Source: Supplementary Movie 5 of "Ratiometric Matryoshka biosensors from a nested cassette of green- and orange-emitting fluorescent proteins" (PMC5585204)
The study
The authors build calcium and ammonium transport sensors in which an orange reference protein (LSSmOrange) is nested inside a green reporter protein, and test them in vitro and in living cells and plants.

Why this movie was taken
It belongs to a test of the calcium sensor MatryoshCaMP6s in a lateral root of a living Arabidopsis seedling (UBQ10 promoter, rdr6-11 silencing mutant background, about one week old). NaCl in liquid medium was added at 147 s (estimated final concentration about 50 mM). This is a processed movie, not raw fluorescence: a black-and-white mask made from the average z-stack projection of the orange channel (570-650 nm). White pixels are kept and black pixels are discarded when the mask is applied to the green-to-orange ratio movie. White therefore marks area only, not brightness or calcium level. Single panel; printed clock runs from 0 to 360 s, 84 frames, about 4.3 s apart. Scale bar 50 µm.

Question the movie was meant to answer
Which pixels count as root at each time point, and does that area change in position, shape or size during the recording?

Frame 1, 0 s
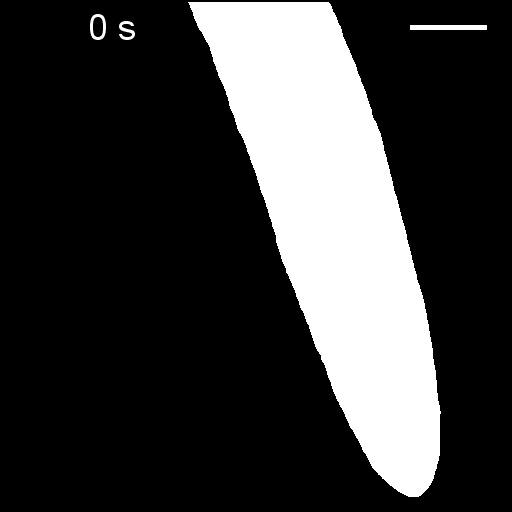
This is the growing end of an Arabidopsis lateral root, still unstressed, 147 s before salt arrives. In such a tip, a root cap covers a meristem of small dividing cells, and the daughter cells later take up water and lengthen against their walls, so turgor sets both growth and organ shape. About 340 µm of root is in view, roughly 80 µm wide and tapering to a rounded apex. Its flanks carry no root hairs, so this is probably cap, meristem and perhaps the start of elongation.

The cells make MatryoshCaMP6s from the broadly active UBQ10 promoter: its green reporter responds to calcium, while the nested LSSmOrange serves as reference. The unbroken mask fits orange sensor across the tissue, though thresholding hides differences between cells, and calcium cannot be read here.

In other work, NaCl raises cytosolic calcium in root cells within seconds and also draws water out osmotically. A root that shrinks, bends or is pushed by added liquid could distort a ratio measured at fixed positions. The smooth, evenly tapered outline is consistent with a turgid, intact root and gives the baseline for detecting such changes; one frame cannot show whether it is growing or drifting.

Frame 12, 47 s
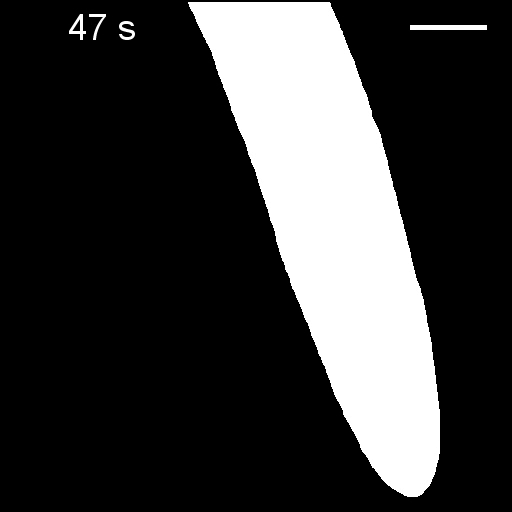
The root holds its size and position through this stretch, still about 100 s before salt. The apex stays within roughly 1 µm of where it was, the width is unchanged, and the flanks differ only by a flicker at the mask edge that comes and goes between neighbouring frames. Steady width is what cells with stable turgor would give, with water uptake and wall resistance close to balance, although turgor itself is not measured.

Nor is there resolvable tip growth. Arabidopsis primary roots often elongate at 100-300 µm per hour in other work, which would move a tip about 1-4 µm in 47 s. This lateral root is probably growing more slowly, or its advance is restrained by the mounting or hidden by movement out of the focal plane; the outline cannot separate these.

For the calcium test, the resting root supplies a stable area, so movement or swelling should add little to the baseline ratio so far.

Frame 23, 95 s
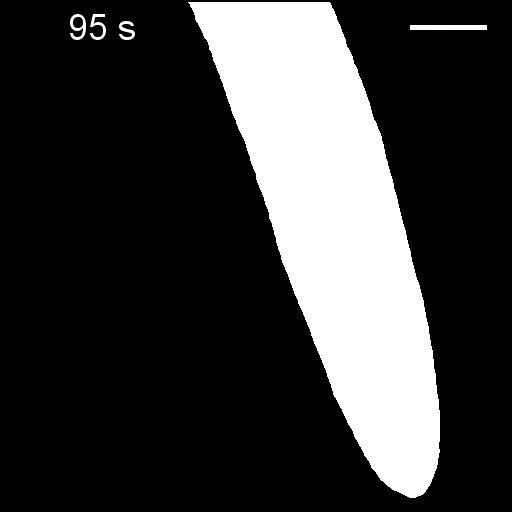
The root still shows no resolved growth, bending or change in girth, about 50 s before salt arrives. Its apex lies within about 1 µm of its position at 47 s, a difference no larger than the edge flicker, and both flanks hold their taper.

The longer wait sharpens the point about growth. Cells elongating behind this region, even out of view, would normally push the whole tip forward. At the primary-root rates quoted earlier, 95 s should give roughly 3-8 µm of advance, which this mask could resolve. Slow lateral-root growth or restraint by the mounting therefore remains likely, although motion in depth would be missed.

The constant width also argues against gradual water loss or swelling before treatment, so the cells are probably still near water balance. Calcium could fluctuate inside them without altering this outline; the steady area shows only that tissue movement would contribute little to such a signal.

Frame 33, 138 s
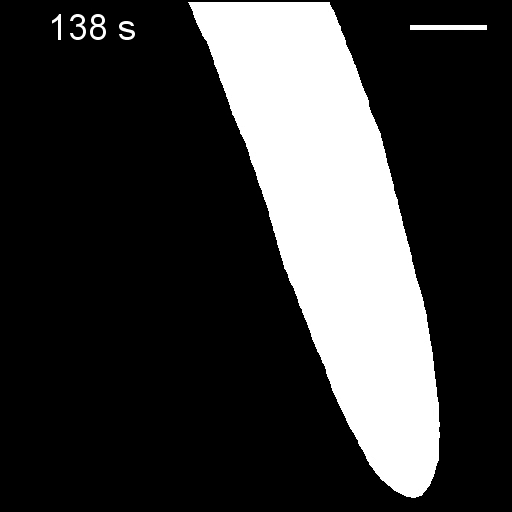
The root tip reaches the last seconds before salt without visible change: at 138 s its apex is still within about 1 µm of its place at 95 s, and the flanks vary only by the edge flicker seen between neighbouring frames. At the primary-root rates quoted earlier, growth since the start should total about 4-11 µm, so slow or restrained elongation remains the likely reading.

This steadiness sets what a salt response must exceed. NaCl at 50 mM adds roughly 0.2 MPa of osmotic pressure, less than the 0.4-0.6 MPa turgor often measured in Arabidopsis root cells. If this root is similar and the salt mixes evenly, its cells should lose only part of their turgor, and their stretched walls should draw in. In girth that might be a micrometre or two, close to the flicker. Lengthwise, a contraction of only 3% summed over the 340 µm in view would pull the apex back about 10 µm. Retreat along the axis could therefore mean shrinkage, while a sideways swing would more likely reflect bending or a push from the added liquid.

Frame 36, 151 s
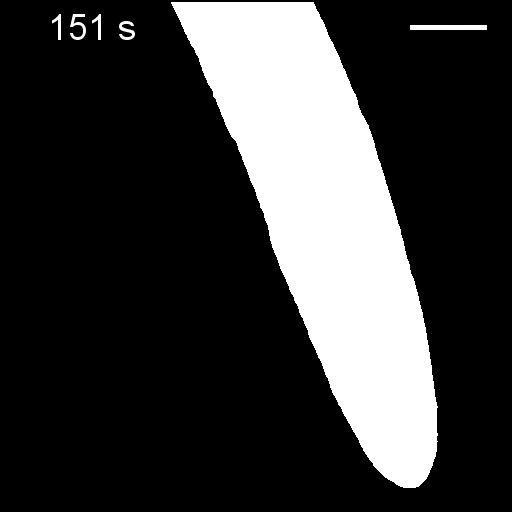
The root swings sideways and begins to shorten as the salt goes in. In the stack stamped 143 s, the older tissue behind the tip has moved sideways by several micrometres while the apex is still in place. By 151 s that end has shifted about 10 µm and the apex has been drawn back about 6 µm, with girth in the mask essentially unchanged.

The two movements may have different causes. The swing carries the whole older end, as a push by handling or incoming liquid on a more basal, less restrained part of the root would. With about 4.3 s between stacks, its start cannot be separated from the nominal addition at 147 s, so uneven water loss out of view is not excluded. The retreat is largely true shortening: in the transmitted-light recording of the same root, cells along the visible axis draw closer by nearly 4 µm, about 2-3% in the older tissue and just behind the apex, and less than 1% between. Cells losing water to salt would probably let their stretched walls recoil in this way.

Any calcium rise is invisible here, but pixels fixed in place would now mix root with background along the flanks, so the ratio analysis needs this updated area.

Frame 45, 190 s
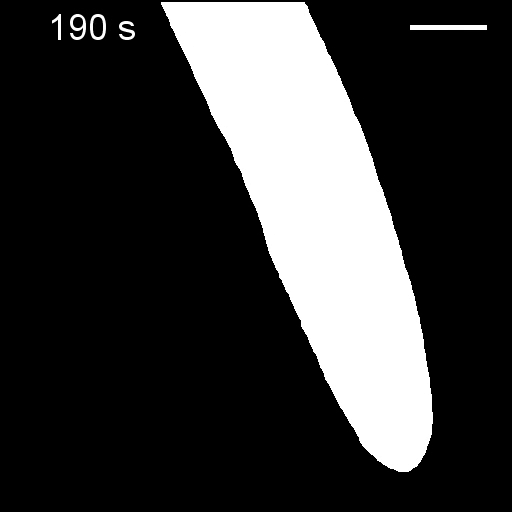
The tip is still being drawn back along its own axis because the root in view is itself shortening, most likely as its cells lose water to the salt. The apex retreats another 11 µm or so by 190 s, at about 0.3 µm per second at first and somewhat less later. Over the same time, cells along the visible axis close up by about 11 µm in the transmitted-light recording of this root, which accounts for nearly all of it. The more basal tissue swings sideways by about 6 µm, mostly before 173 s, so the root also tilts slightly.

The shortening does not start evenly. At 160 s the older visible tissue and the region just behind the cap have contracted by 4-5%, but the meristem between them by only about 1%; by 190 s the meristem has reached 3-5%. The companion ratio recording follows a similar order, with calcium signal high in the older tissue and rising near the apex by 160 s, and last in the middle of the meristem. Both may follow the arrival of salt, though neither is shown to cause the other.

Girth falls by less than 3% between cells inside the root, too little for the mask to resolve. Transversely aligned cellulose, known from other work on growing roots, would resist narrowing more than shortening.

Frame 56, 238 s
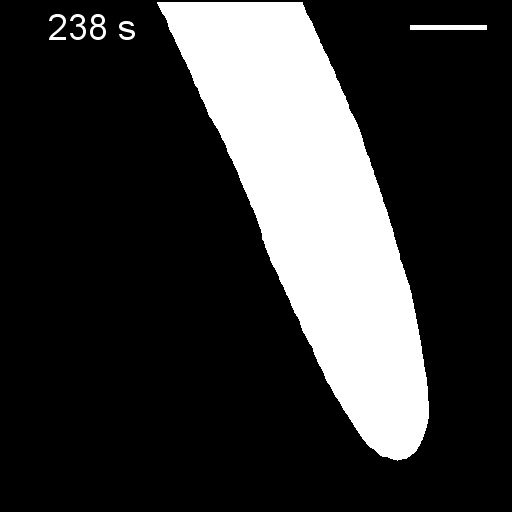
The visible root is still shortening, more slowly and now almost purely along its axis, about 90 s after salt arrived. The apex retreats another 8-9 µm by 238 s, averaging roughly 0.18 µm per second against nearly 0.3 before. The basal end of the visible root shifts sideways by only about 2 µm, so the initial swing has largely ended.

The cap and meristem are not simply carried by something behind them. In the transmitted-light recording, cells along the visible axis close up by about 7 µm in this interval, most of the retreat, and total contraction reaches about 7% in the meristem, 8% in the older tissue and 11% just behind the cap. The apex stays in focus there, so the root is unlikely merely to be tipping in depth. Stopping growth alone would not pull cells together, whereas turgor loss would; poplar roots also contract and move for a few minutes after osmotic stress [PMC5100013].

Some older outer cells now show rounded protoplast ends standing away from their end walls in transmitted light, the form called convex plasmolysis [PMC4844282]. Those cells have lost their turgor, so the salt was probably stronger locally than its estimated final level, or their turgor was low. Calcium is not shown here, but fixed pixels would now lose tissue at the apex.

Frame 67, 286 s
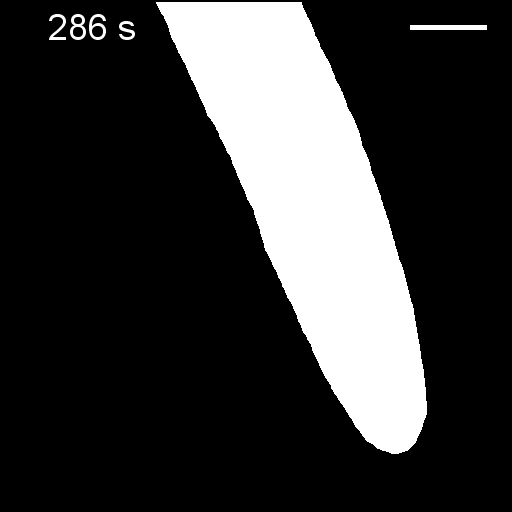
The root is still shortening along its axis, but the movement is settling toward a new length about 140 s after salt arrived. The apex retreats only 4-5 µm by 286 s, close to 0.1 µm per second and about half the previous rate, without a sudden step. The basal end of the visible root shifts by less than 1 µm, and the mask keeps its girth. Cells in view close up by nearly 4 µm over the same time in transmitted light, so most of the retreat still arises in the visible cap, meristem and older tissue; the meristem, late to start, has now contracted by 7-9%.

This fading is what osmotic shortening should look like: as water leaves, the difference in water potential that drives the loss shrinks, until elastic walls and remaining turgor, where any is left, reach a new balance. Salt spreading gradually through the liquid and into the tissue would also set the pace. A displaced root merely sliding back against its mounting would keep its cells equally spaced, so sliding can explain only the small remainder.

The tip has not begun to move forward again, so the outline gives no sign of turgor recovery or resumed growth.

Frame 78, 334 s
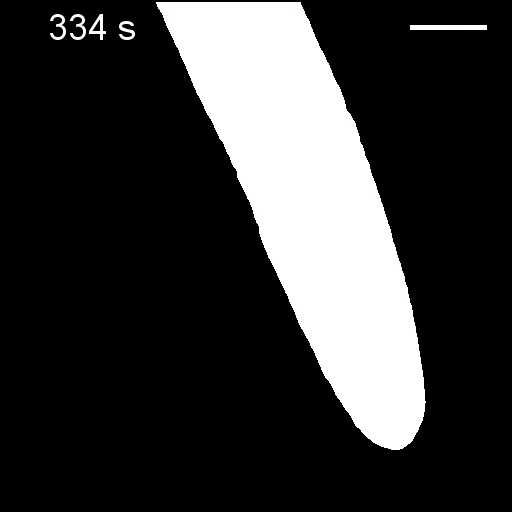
The root has almost finished shortening about 190 s after salt arrived. Its apex retreats only 2-3 µm more by 334 s, near 0.05 µm per second, so the rate has roughly halved again. The basal end of the visible root holds still, and girth changes no more than the edge flicker. Cells along the visible axis close up by another 2 µm in transmitted light, taking the contraction to about 10% of the tracked length.

Single root cells exchange water within seconds to tens of seconds in pressure-probe studies, so this minutes-long decline was probably paced by salt reaching the cells: diffusion over 500 µm of still liquid takes more than a minute. Slow creep of walls relieved of turgor could add to it. Mechanical settling of the displaced root may contribute a few micrometres, but would not by itself bring the cells closer together.

The total retreat, now about 33 µm, shows no rebound. Arabidopsis root cells in other work rebuild turgor by taking up ions over tens of minutes, so its absence here says little about later recovery. For the ratio analysis, the root area is again nearly stable, but shorter and displaced from its starting position.

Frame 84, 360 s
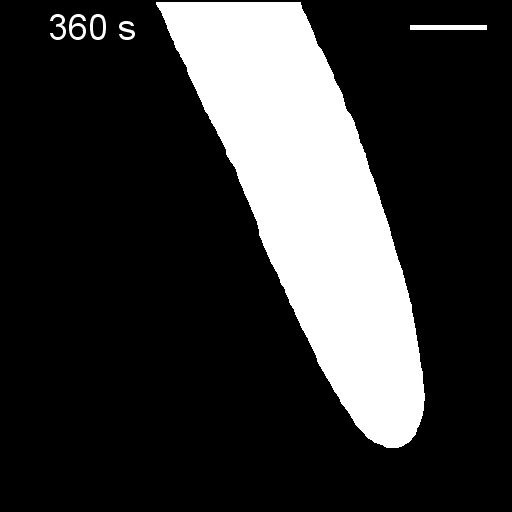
The root has all but come to rest at a shorter length, about 210 s after salt arrived. Its apex draws back only another 1-2 µm by 360 s, hardly more than the edge flicker, while the older visible tissue stays put and girth holds. Water loss is probably approaching a new balance: cells in view are about 10% closer together along the axis than before salt in transmitted light, but only 2-3% closer across it.

The smooth mask hides one sign of this water loss. Several older outer cells in transmitted light have rounded protoplasts pulled away from their end walls, so these cells are plasmolysed, not just at lower turgor. Detachment at the ends of scattered cells leaves sensor along the flanks, which is why the outline neither narrows nor roughens clearly.

Over the recording, the apex moves back by about 35 µm, and the mask shortens by about 27 µm with almost no loss of girth. Its smaller area therefore mostly reflects a shorter root, not tissue leaving the view, and the ratio needs this moving mask. Neither turgor recovery nor renewed growth is visible.

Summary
A root tip keeps its shape through turgor pressing on cell walls. Here LSSmOrange from the MatryoshCaMP6s sensor marks living tissue as area only. From 0 to 138 s the lateral root tip kept its position, girth and taper, with no resolved growth. Around the nominal salt addition at 147 s, within one stack interval, the older visible tissue swung sideways and the apex began to draw back. The swing was mostly over by about 173 s, but the apex kept retreating along its axis at a falling rate, from about 0.3 to 0.05 µm per second, and nearly stopped by 360 s, about 35 µm from its start. Most of this was the visible root shortening: in the companion transmitted-light recording its cells ended about 10% closer together along the axis and only 2-3% closer across it, and some older outer cells plasmolysed. Water loss to salt is the likely cause of the shortening; the swing was probably mechanical. No recovery or renewed growth was seen.

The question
The movie answers this clearly for the projected outline. At each time the root pixels form one unbroken tapering area. The root kept its place from 0 to 138 s, then changed position and length: by 190 s the apex had retreated about 18 µm, by 286 s about 31 µm and by 360 s about 35 µm. The visible part tilted by a few degrees. The mask's length fell from about 337 to 310 µm and its area by about 8%, with girth nearly constant and the extreme tip slightly blunter. Tracked cells show that the loss is mainly real shortening, because the older tissue slid back only about 3 µm. Whether root beyond the view also shrank is unknown. Calcium cannot be read in the mask.

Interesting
First, the retreat slows smoothly, its rate roughly halving every 45–50 s, and shortening begins in the older tissue and just behind the cap before it reaches the meristem between them. Salt probably reaches or empties these cells at different speeds. Confidence is high for the shortening, moderate for an osmotic cause, low for the reason for the order. Tracking cells after NaCl, iso-osmotic sorbitol or plain medium would test it.

Second, displacement, shortening and the calcium rise overlap. In the companion ratio recording, the signal near the apex rises by 160 s and in the middle of the meristem last, close to the order of shortening. Bending, touch or turgor loss could each contribute to the calcium signal; this is a guess. Adding salt-free medium the same way, or salt by gentle perfusion of an anchored root, would separate them.

Third, some outer cells plasmolysed although an evenly mixed 50 mM NaCl should leave typical root cells some turgor. Local salt may have been stronger than estimated, or turgor lower. Confidence in the rounded protoplasts is high; in the cause, low. A dye in the added liquid would report the concentration reaching the root.

